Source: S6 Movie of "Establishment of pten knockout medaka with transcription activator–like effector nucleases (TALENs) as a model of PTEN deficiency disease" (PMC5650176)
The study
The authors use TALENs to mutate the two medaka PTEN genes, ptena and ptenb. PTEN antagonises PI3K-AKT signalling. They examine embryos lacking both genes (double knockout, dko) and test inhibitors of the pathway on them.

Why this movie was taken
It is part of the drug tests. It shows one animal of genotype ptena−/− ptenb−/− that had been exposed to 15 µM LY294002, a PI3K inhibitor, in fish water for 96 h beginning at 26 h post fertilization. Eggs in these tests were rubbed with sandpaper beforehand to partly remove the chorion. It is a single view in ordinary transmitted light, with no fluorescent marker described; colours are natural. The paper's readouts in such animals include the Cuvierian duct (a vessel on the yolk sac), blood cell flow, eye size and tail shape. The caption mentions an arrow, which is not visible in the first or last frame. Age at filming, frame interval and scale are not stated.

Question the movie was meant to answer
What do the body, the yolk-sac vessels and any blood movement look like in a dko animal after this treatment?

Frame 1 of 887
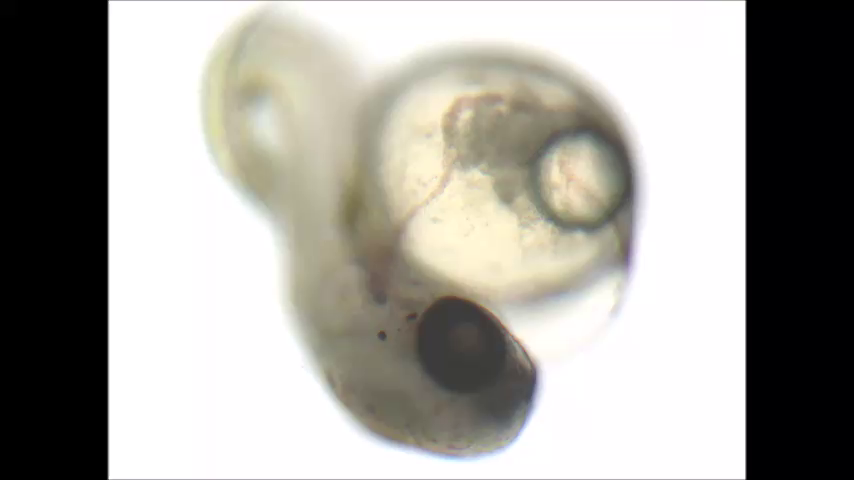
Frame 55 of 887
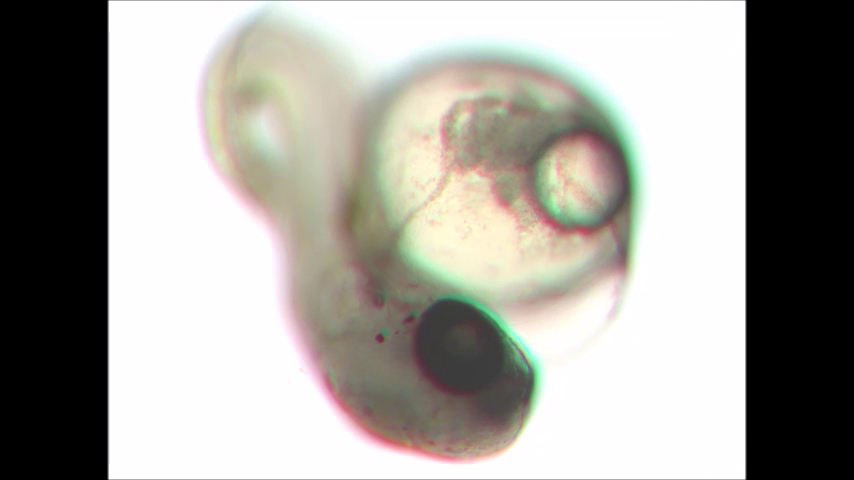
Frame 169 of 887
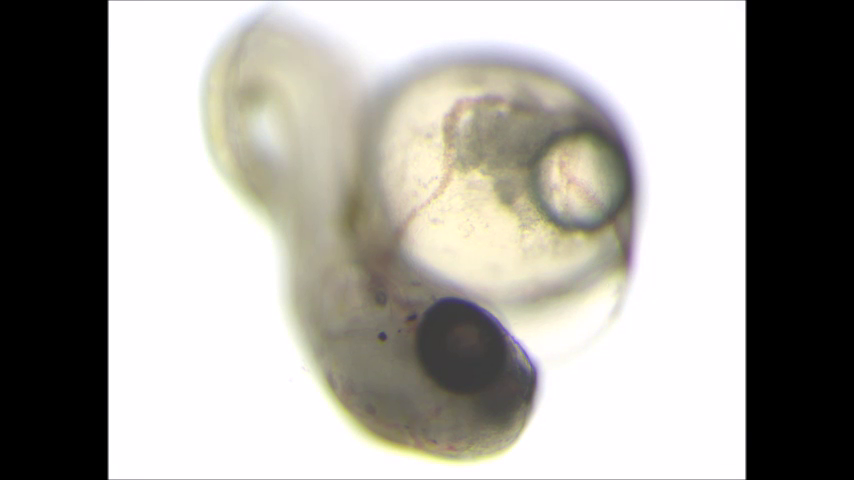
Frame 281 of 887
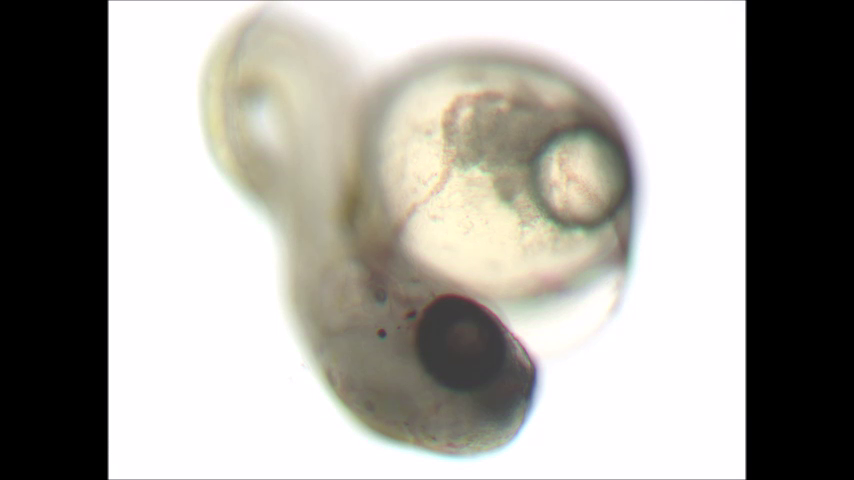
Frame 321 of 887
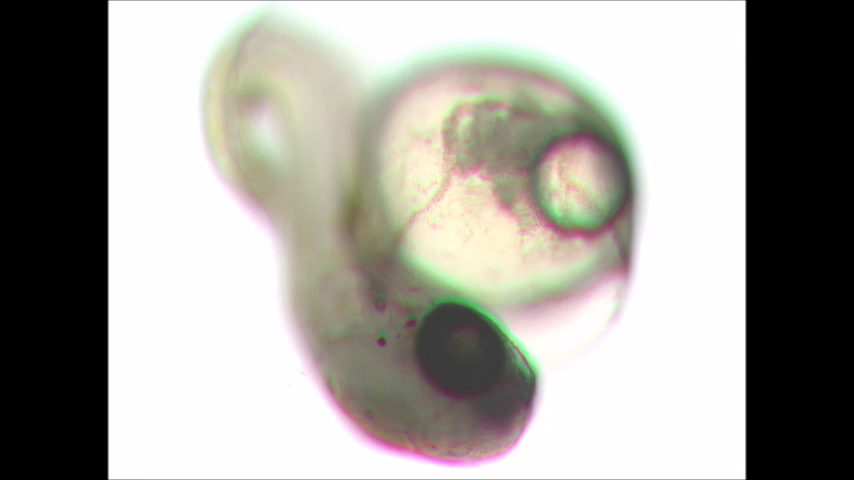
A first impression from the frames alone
Filled, open yolk vein carries blood only at a one-way crawl. Seen: grains inside the channel drift away from the head, always in the same direction, by about a quarter of an eye diameter over the movie. Yolk specks beside the channel stay put. Established: a medaka of at least 122 hpf, the minimum age if it was filmed after the treatment, normally has brisk yolk circulation. Inference: LY294002 may allow a vein to form and fill while leaving cardiac output or vascular resistance abnormal, so vessel patterning and perfusion would be rescued to different degrees. Sparse sampling could also hide a to-and-fro pulse on top of the creep.

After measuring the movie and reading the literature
Blood barely creeps through one rescued yolk vein
In the one drug-treated double-mutant medaka that hatched, grains that are probably blood cells fill a yolk vein but make only slow net progress along it, away from the head; why they are so slow was not tested.

What could not be tested comes first. Whether the heart beats is unknown, because image jitter swamped my maps. The matched comparison finished in only one other movie. So the cause of the slow flow is open.

The movie shows the one pten double-knockout medaka that hatched after LY294002. A reddish vein leaves the body behind the head and joins a tinted arc on the yolk. Do its contents move?

They do, slowly. True images arrive about every eight file frames, and red, green and blue are refreshed in turn; the coloured fringes are jitter, not biology. After alignment, kymographs show slanted streaks running from the head end toward the arc in all three colours. Fits over windows are forward in 24 of 24 for the vein; a control line is mixed. Single steps are noisier: 61 forward, 13 backward and 10 zero, against 33, 38 and 8 in the control. Two dark ridges advanced 14 and 22 pixels, while fixed marks shifted by about 0.1-1.4. Some measurements are weaker: early windows barely prefer motion to none, the green control leans forward over four cycles, and my ridge tracker slightly favoured forward hops and merged ridges. Net creep is still the best reading; 'always forward' is too strong for single steps.

Sparse sampling probably did not create the crawl. Colours exposed at different moments show grains at the same place in the median, though with a tail in red against blue. In S4, another LY294002-treated double mutant, vessel texture is lost within one colour cycle (correlation 0.25). Four other movies also contain fast-changing regions, but I chose those regions for being fast, so they are only supporting evidence. A small pulse remains possible.

The interpretation is partly supported. In this one animal a vein is formed and filled while its contents barely advance, so shape and flow are uncoupled here. That this is an effect of the drug is not supported: S4 had the drug and did not creep. The hatchling could not swim, and untreated double mutants have stagnated blood and die by 12 days, so a failing animal is the likeliest cause. Chilling, anaesthetic or passive settling would look the same.

The paper reports the duct in this animal, but I found no flow speed in the passages and five figures viewed; Figs 1-5 and three supplementary figures were not viewed. Low flow in sick medaka is known from other causes. High-speed filming of heart and vein in several hatchlings, with temperature and anaesthetic recorded, would settle the cause.

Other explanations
1. Chilled or anaesthetised when filmed: Methods name tricaine for fish, not for this movie. Fits equally; untested. About 0.15.
2. No heart-driven flow, only settling or displacement by yolk contraction: untested because no heartbeat could be measured. About 0.15.
3. Fast or pulsing flow aliased by sparse sampling: for it, inter-colour offsets were usable in only 26, 23 and 32 of 36 frames, with a R-B tail up to 4.9 px, and cycle-to-cycle steps scatter; against it, median offset is 0 in all three pairs, streaks are continuous, and S4 loses texture under the same camera mode. About 0.07. A small or fast pulse on top remains possible.
4. Registration drift: against it, fixed marks shifted 0.1-1.4 px; for it, the green control lean at four cycles. About 0.04.
5. Wall or yolk granules: against it, movement follows the lumen; no red-cell marker exists to prove blood. About 0.04.

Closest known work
Nearest: PMC5650176 (source; passages and five figures opened): same animal, duct formation and partial rescue reported, stagnated blood in untreated dko; what is left as new is the measured slow net movement in this one duct.
PMC3759335 (passages opened): zebrafish pten double mutants, excess angiogenesis suppressed by LY294002; opposite vessel phenotype, no flow speed in the passages read.
PMC10740882 (passages opened): medaka embryos with thrombi and low blood flow after a pesticide metabolite; same kind of sign, different cause.
PMC3936829 (not opened; abstract opening only): medaka heartbeat and back-and-forth flow at low temperature.

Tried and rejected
Heartbeat maps in the main movie: dominated by jitter, inconclusive; low-jitter version not run (script error). Raw duct correlation of 0.84: set largely by static walls, not used as evidence; with the mean removed it is 0.16, and wild type gave 0.40, so that statistic does not separate slow from fast flow. Absolute speed: no interval or scale. Published medaka yolk-vein speeds: none found. No calls were left to repeat any of these.

